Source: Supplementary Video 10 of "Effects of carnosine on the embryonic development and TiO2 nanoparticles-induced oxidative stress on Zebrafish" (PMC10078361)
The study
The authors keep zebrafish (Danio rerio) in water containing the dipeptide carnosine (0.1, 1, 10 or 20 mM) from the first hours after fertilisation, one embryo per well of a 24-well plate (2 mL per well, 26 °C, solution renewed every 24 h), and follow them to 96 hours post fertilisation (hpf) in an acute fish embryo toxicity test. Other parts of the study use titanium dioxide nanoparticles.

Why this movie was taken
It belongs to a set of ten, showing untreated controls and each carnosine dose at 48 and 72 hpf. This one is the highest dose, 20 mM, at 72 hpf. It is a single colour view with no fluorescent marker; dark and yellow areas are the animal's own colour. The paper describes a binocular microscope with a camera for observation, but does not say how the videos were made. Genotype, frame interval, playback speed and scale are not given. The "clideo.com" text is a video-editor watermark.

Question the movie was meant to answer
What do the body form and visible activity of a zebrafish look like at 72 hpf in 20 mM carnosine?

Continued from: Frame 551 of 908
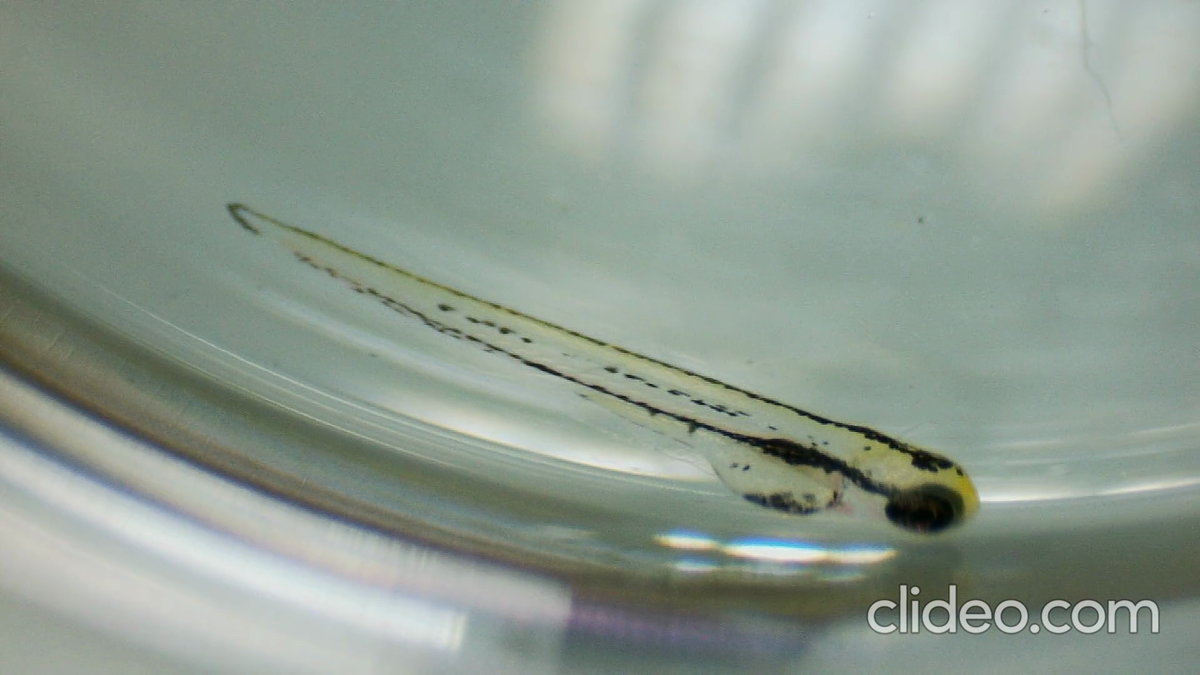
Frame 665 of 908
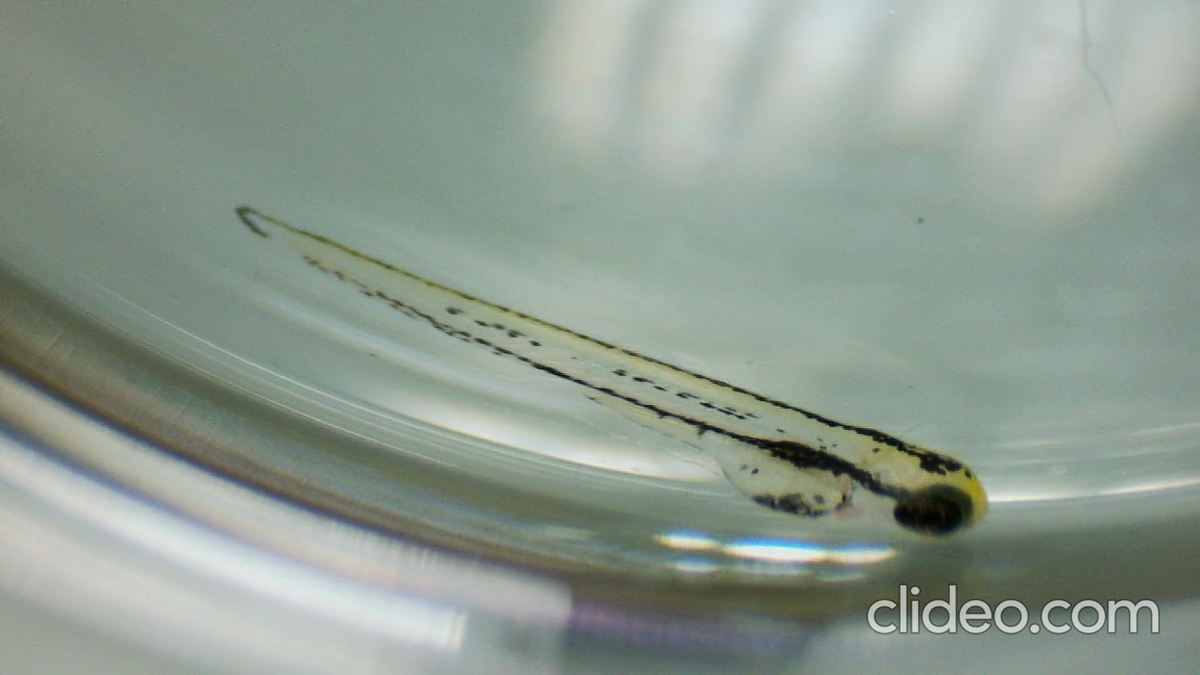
The larva rests through most of this interval and then makes another push. From frame 551 to about 639 the body does not move while the heart beats some 16 times at an unchanged pace. Between about frames 639 and 651 the head dips about 0.3% of body length toward the belly and the whole body advances about 1%; the head dip then relaxes slowly, as after the earlier pushes.

The head dips first and forward travel builds a few frames later, which suggests a force acting at the front of the body. A pectoral fin stroke would fit, as would a slight contraction of the front trunk. In other work, zebrafish larvae make bouts of fin movement without swimming, which stir the water along the skin through which they breathe (PMC4097112). The fins are not resolved here, so this remains a guess. A current is unlikely to start so abruptly and stop again with the well and reflections unchanged.

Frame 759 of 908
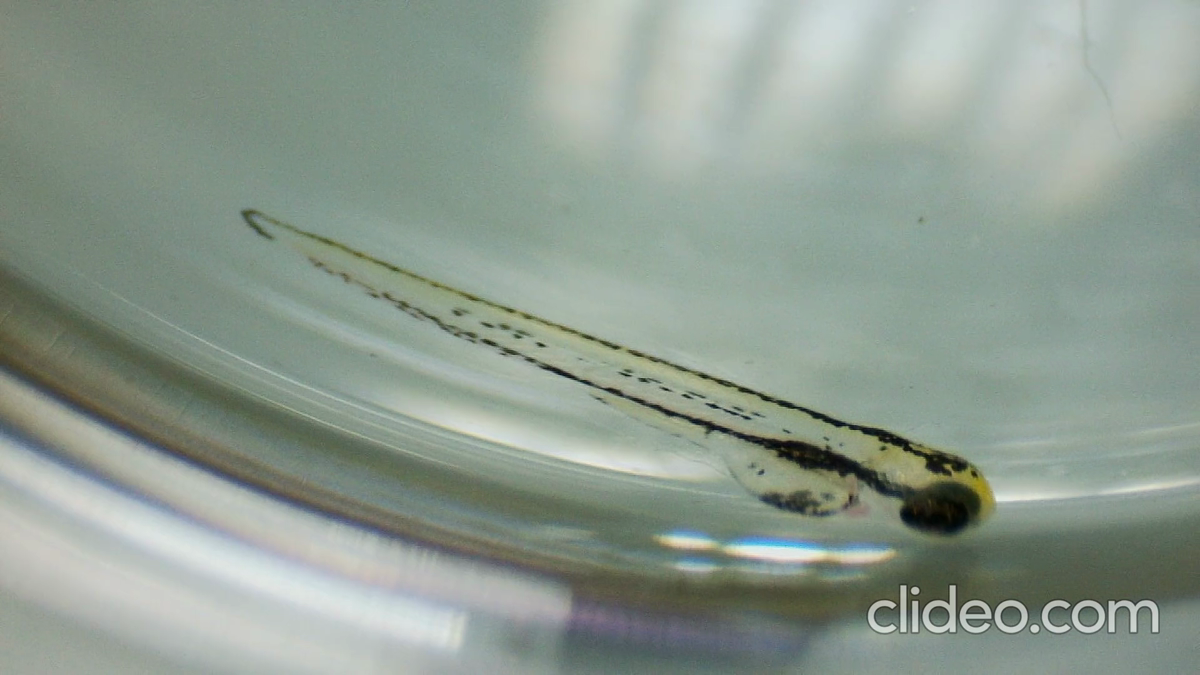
The larva makes two more movements, and the second differs from all before it. Between about frames 669 and 681 a short push advances the body by about 0.6% of its length. Between about frames 697 and 711 the head dips and rolls, turning the back toward the viewer by about 0.8% of body length at the head, and the eye draws slightly tailward, but the body gains no ground. The head then swings back, quickly at first and more slowly over the next thirty frames, and the larva lies still by the end.

In the second movement the head starts first and the displacement falls off toward the tail, which hardly moves, so the front of the body twists relative to the rest. A current carrying a rigid larva would not do this. Uneven pectoral fin strokes or a slight bend of the front trunk are more likely, the return probably being passive.

The blood tint ahead of the yolk keeps its beat between movements. So 20 mM carnosine has not abolished the heartbeat, and the movements suggest that weak motor activity also remains.

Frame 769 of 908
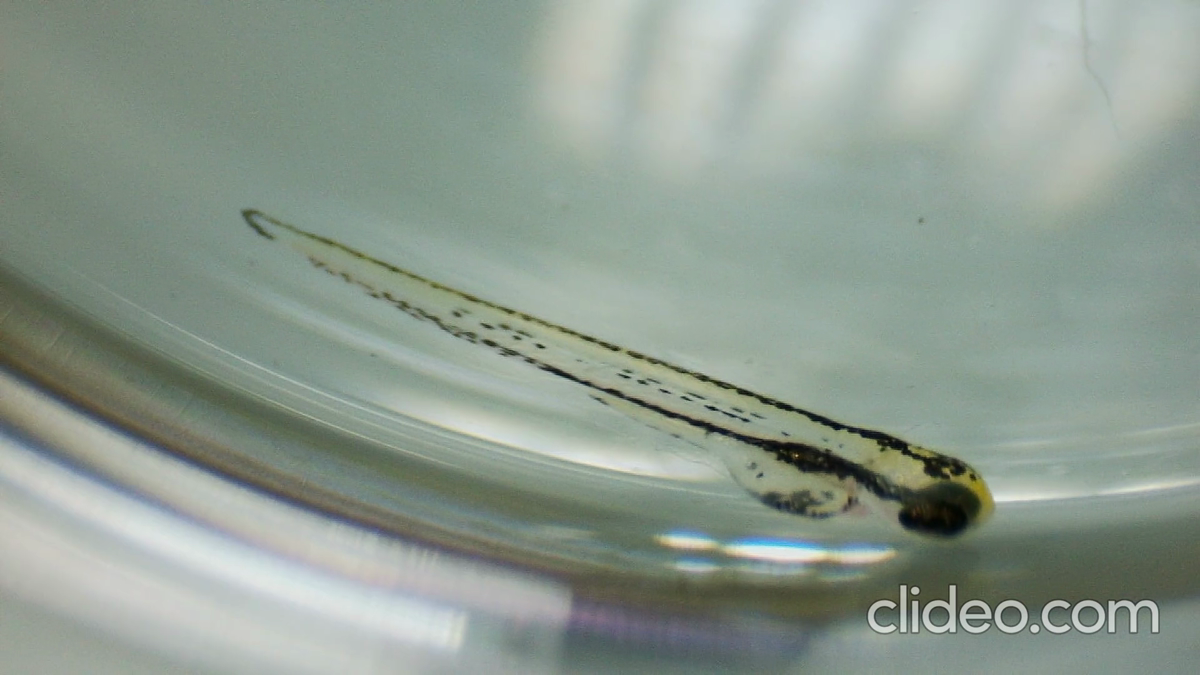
The larva rolls its front end sharply and is already rolling back. From about frame 759 the head dips nearly 1% of body length toward the belly and its back turns toward the viewer, so that the dorsal melanophores close on the flank spots and more of the paler upper rim of the eye shows. This peaks at about frames 763–765; by the end about two thirds of it has been undone. The tail tip stays within about 0.2% of body length, and the body gains no ground.

The roll takes about one heartbeat and the return is slower, as if a brief muscle act were followed by passive righting. Pigment in the skin moves with the eye, so this is not eye rotation alone. A pectoral fin stroke or a slight front-trunk bend could cause it; in six-day larvae a small bend near the swim bladder corrects roll (PMC10006170), though this larva is younger and nothing shows that it was tilted first. Neither fins nor bend are resolved.

The heart beats roughly twice here, but the roll moves the same region, so single changes in the blood tint cannot be read as filling or emptying.

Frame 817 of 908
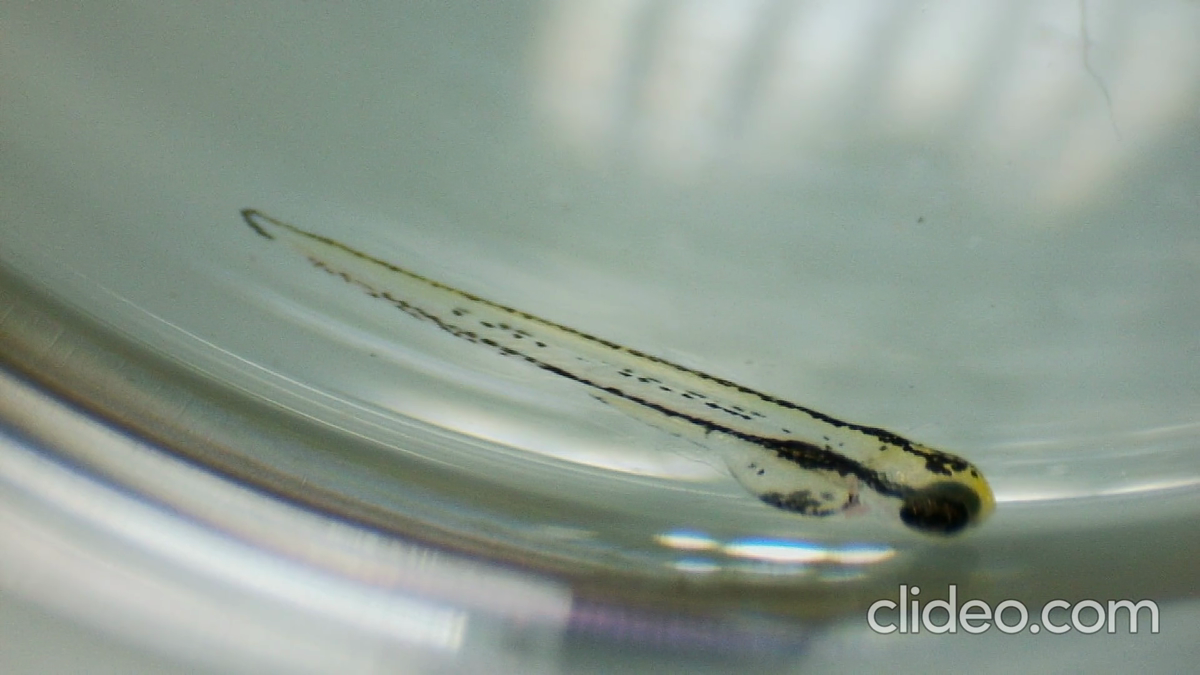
The larva completes its return from the roll and lies still, its heart beating on at the usual pace. Over the first twenty to thirty frames the head eases back toward the back side, each step smaller than the last, until eye and head pigment have the same position and outline as before the roll. The tail tip stays in place and the trunk muscle makes no bend or tail flick. The roll was therefore temporary, and a slow approach to the old posture is what passive righting would give once muscle force had ended.

The blood tint ahead of the yolk goes through eight or nine beats in this nearly motionless body. The strand above the fixed dark spot persists between them, as venous inflow might.

Glints over the dark patch above the yolk, probably from iridophores whose reflecting crystals depend on angle, fade as the body rolls back. Their dimming needs no loss of pigment, although compression also softens them during quiet stretches. The stillness remains uninterpretable without a stimulus or control.

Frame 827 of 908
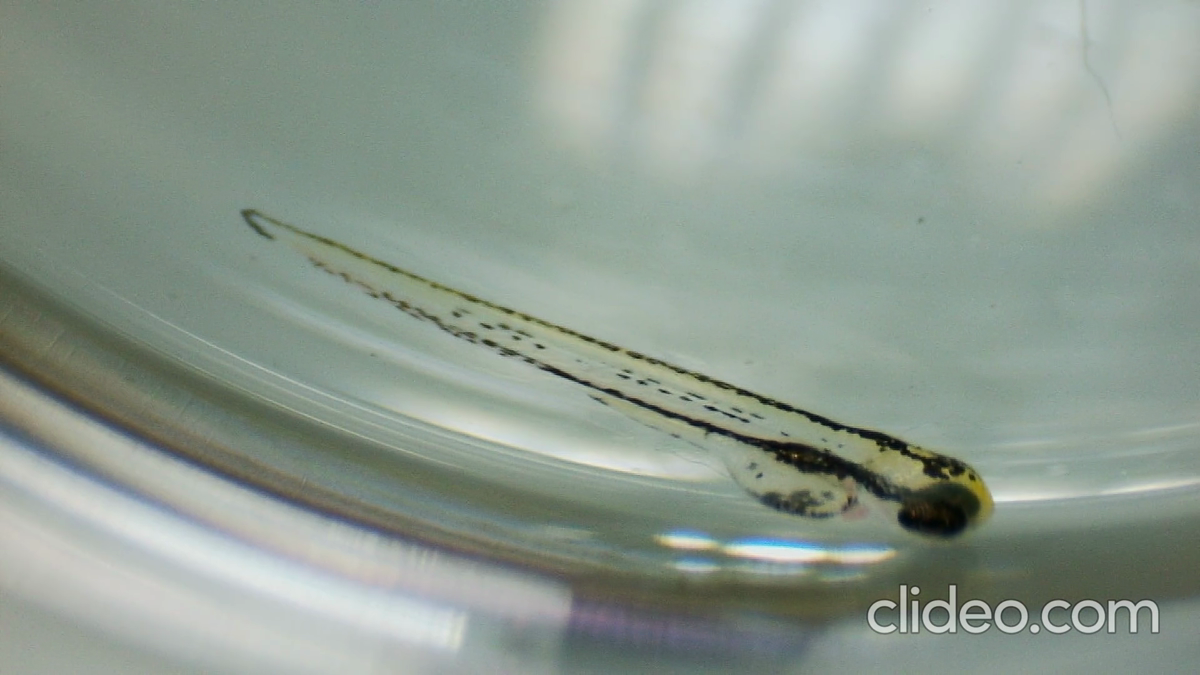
The larva rolls its front end a third time in the same way and again starts to right itself. From about frame 817 the head dips 1% of body length toward the belly with its back turning toward the viewer, reaching a peak at about frame 823; by the end more than half of this has been undone. The yolk moves less than the head and the tail tip hardly at all, so the front of the body twists rather than travels.

The close likeness to the earlier rolls, in size, speed and slow return, points to a repeated motor act rather than random tipping. Weak pectoral fin strokes or a slight bend of the front trunk remain the best guesses, since neither is resolved. The purpose could be posture, or stirring of the water near the skin.

Glints over the dark patch above the yolk brighten with the roll, as angle-dependent reflection by iridophores predicts. The blood patch ahead of the yolk changes too, but as the roll shifts that region within a beat or two, single changes cannot be assigned to filling or emptying.

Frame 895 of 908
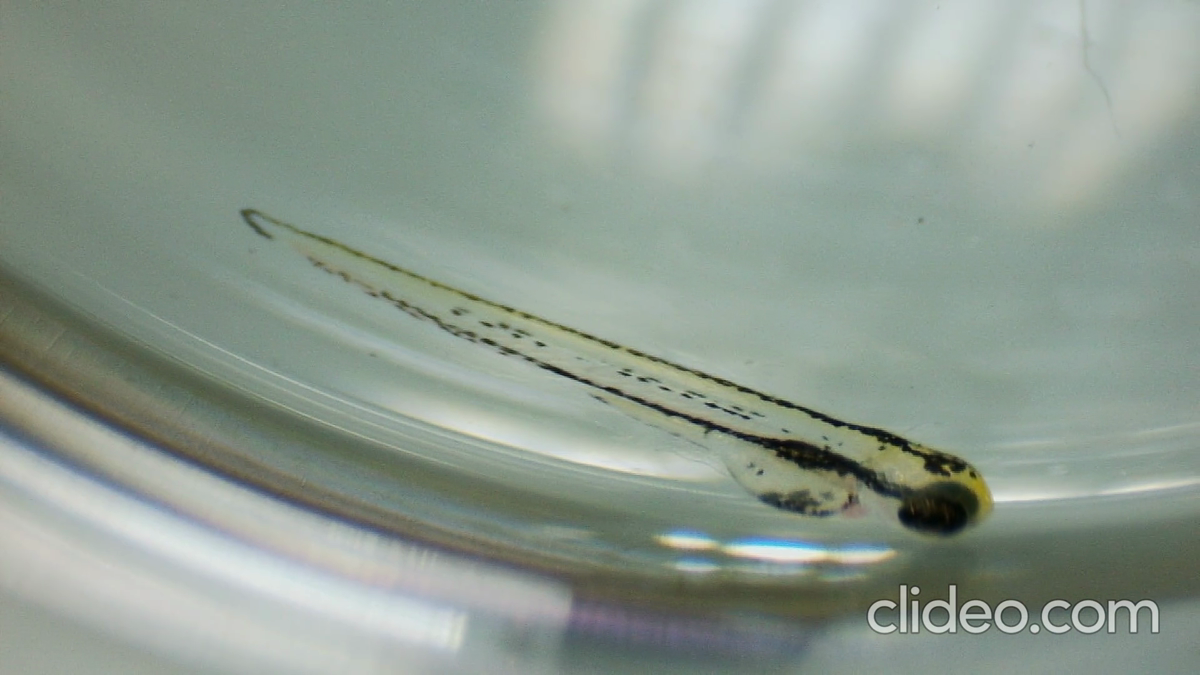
The larva rights itself fully from its last roll, rests, and begins yet another at the end. The head eases back toward the back side over about thirty frames until it regains its earlier position and outline, while the tail tip stays put. It then lies still for about thirty to forty frames. In the last pair of frames the head dips slightly again and the eye moves tailward, the way the previous rolls began.

So the animal alternates brief, weak movements of its front end with longer rests. The slow return fits passive righting, and the iridophore glints above the yolk dim as it proceeds, though compression may contribute.

The heart goes on beating about every 5–6 frames in the resting body. So near the movie's end, the larva in 20 mM carnosine keeps a straight axis, patterned pigment, no gross oedema and a regular heartbeat. It has made no full swimming bout, but without a stimulus or matched control that is not evidence of toxicity.

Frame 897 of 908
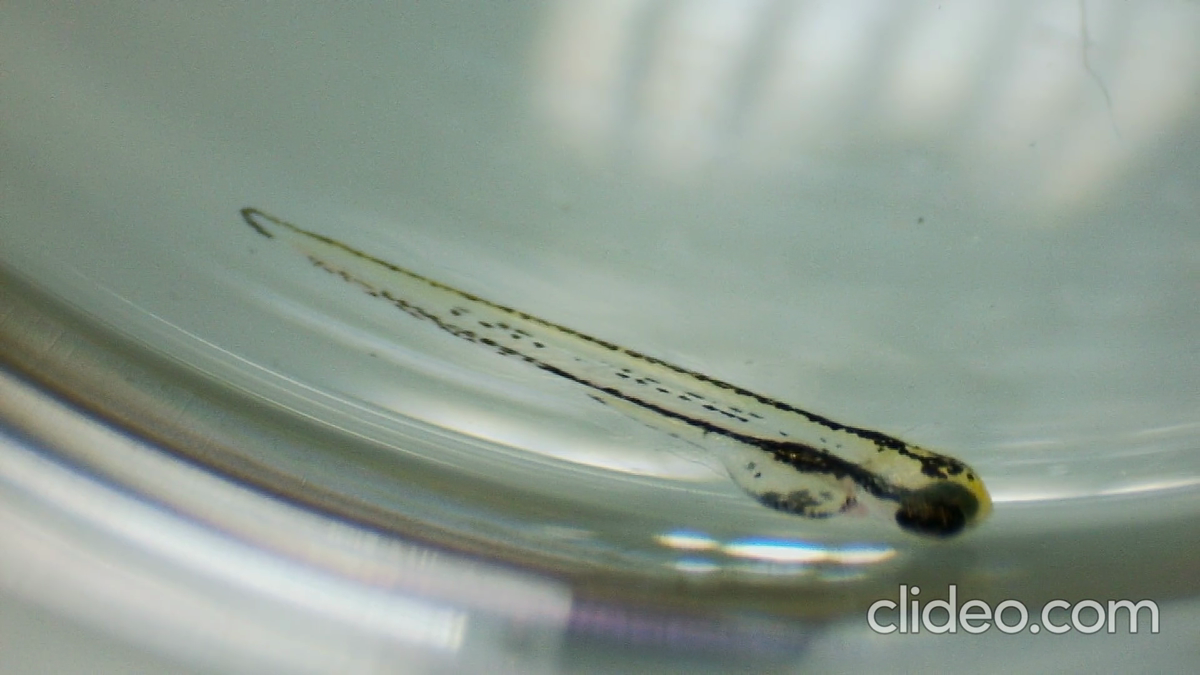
The larva is part-way into another roll of its front end. Between these two frames the head dips nearly 0.4% of body length toward the belly, its dorsal melanophores and flank spots turn toward the viewer, and the eye shifts tailward with more of its paler upper rim showing, while the tail tip hardly moves. The trunk stays nearly straight. It begins like the earlier rolls, so a weak, repeated motor act is more likely than passive tipping, although fin strokes and slight trunk bends are not resolved.

The iridophore glints above the yolk return with the roll. Detail sharpens whenever the body moves, so I treat their brightness as only weak evidence of angle.

The blood patch against the yolk goes from strong to pale while the spot just ahead of it strengthens. Red cells passing from one chamber to the next would do this within part of a beat; the roll blurs this single step, but the steady beat before it makes the reading reasonable.

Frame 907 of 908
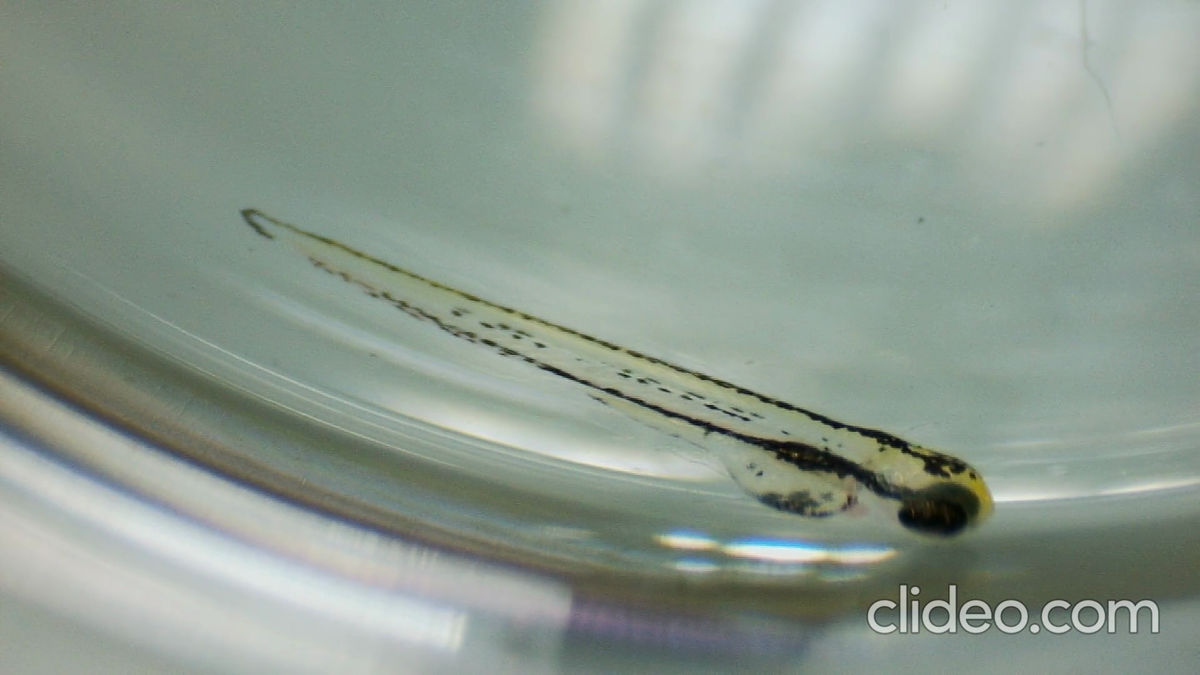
The larva's last roll peaks at about frame 899 and is more than half undone when the movie stops, so the animal ends while settling back rather than fully at rest. The head returns toward the back side and slightly forward, the tail tip stays put, and the trunk shows no bend. A quick roll and slower return again suggest a brief muscle act followed by passive righting.

The heart beats about twice in these ten frames: the blood patch ahead of the yolk strengthens near frames 900–901, pales by 903, strengthens at 905 and pales again by 907. At a playback of 25–30 frames per second this would be about 270–330 beats per minute, well above the roughly 170 reported for larvae of this age in other work (PMC13262856), so the movie probably runs faster than life or has a lower frame rate. The pace per frame therefore cannot be turned into a heart rate.

Over the whole movie, the larva in 20 mM carnosine keeps a straight, well-pigmented body without gross oedema, a regular two-chamber heartbeat, and brief, weak movements between rests. Without a stimulus or matched control, reduced activity cannot be separated from ordinary rest.

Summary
A hatched zebrafish larva combines segmented trunk muscle around a notochord, neural circuits that trigger movement, a heart circulating blood, and remaining yolk as fuel. Only frame numbers are available as times. At frame 1 the larva has a nearly straight axis, pigmented eyes and ordered melanophore stripes, so neural crest derivatives have differentiated, and this body plan is kept to frame 907.

The heart beats throughout. Ahead of the yolk the blood tint pulses regularly, about once every 5.5 frames, in two adjoining spots almost out of step, as expected of atrium and ventricle. The pace does not change measurably from start to end.

The larva lies motionless for the first 227 frames, then moves in twelve brief bursts starting near frames 227, 247, 269, 285, 315, 433, 639, 669, 697, 759, 817 and 893. The first eight push it head-first, about 8% of body length in all. The last four roll the front of the body, with the back turning toward the viewer, without travel. Each burst lasts roughly one to two heartbeats; the head then swings back more slowly, and rests of up to nearly two hundred frames separate the bursts. Weak pectoral fin strokes or slight trunk contractions probably cause them, with passive recoil afterwards; neither is resolved.

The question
This movie answers the question partly. Body form is fairly clear in frames 1, 275, 551, 817 and 907: this larva in 20 mM carnosine is hatched, nearly straight and well pigmented, with tapering yolk and no gross oedema. Mild oedema or fine defects could escape this resolution.

Visible activity consists of a regular heartbeat and brief, weak, repeated movements, with no full swimming bout. In the same series, the 1 mM larva at this age also moves in short bursts, while the 10 mM larva only drifts smoothly by under 1% of its length and the untreated larva makes no clear burst of its own. One unstimulated larva per dose, without a time scale, cannot show whether carnosine altered development, heart rate or motor behaviour.

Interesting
The heart can be timed without a label. One beat spans about 5.5 frames here and 5.3–5.5 in the 0.1, 1 and 10 mM larvae; the untreated movie gave no clean rhythm. If the frame rates match, these treated larvae beat alike at all doses. Only alternate frames were measured, so a faster cycle of about 3 frames is not excluded, and the true rate needs the original frame interval. Timed, uncompressed recordings of controls and each dose would settle it.

The pushes and rolls start abruptly while the well and surface reflections hold still, and in the rolls the front of the body moves while the tail hardly does. I favour active strokes, with moderate confidence, over water movement. Fast, close imaging of the pectoral fins, tracer particles beside the larva, and an anaesthetised larva in the same well would separate these.

The dark hook at the tail tip is normal pigment: the untreated and 10 mM larvae at 72 hpf have the same hook. It should not be read as caudal curvature caused by carnosine.

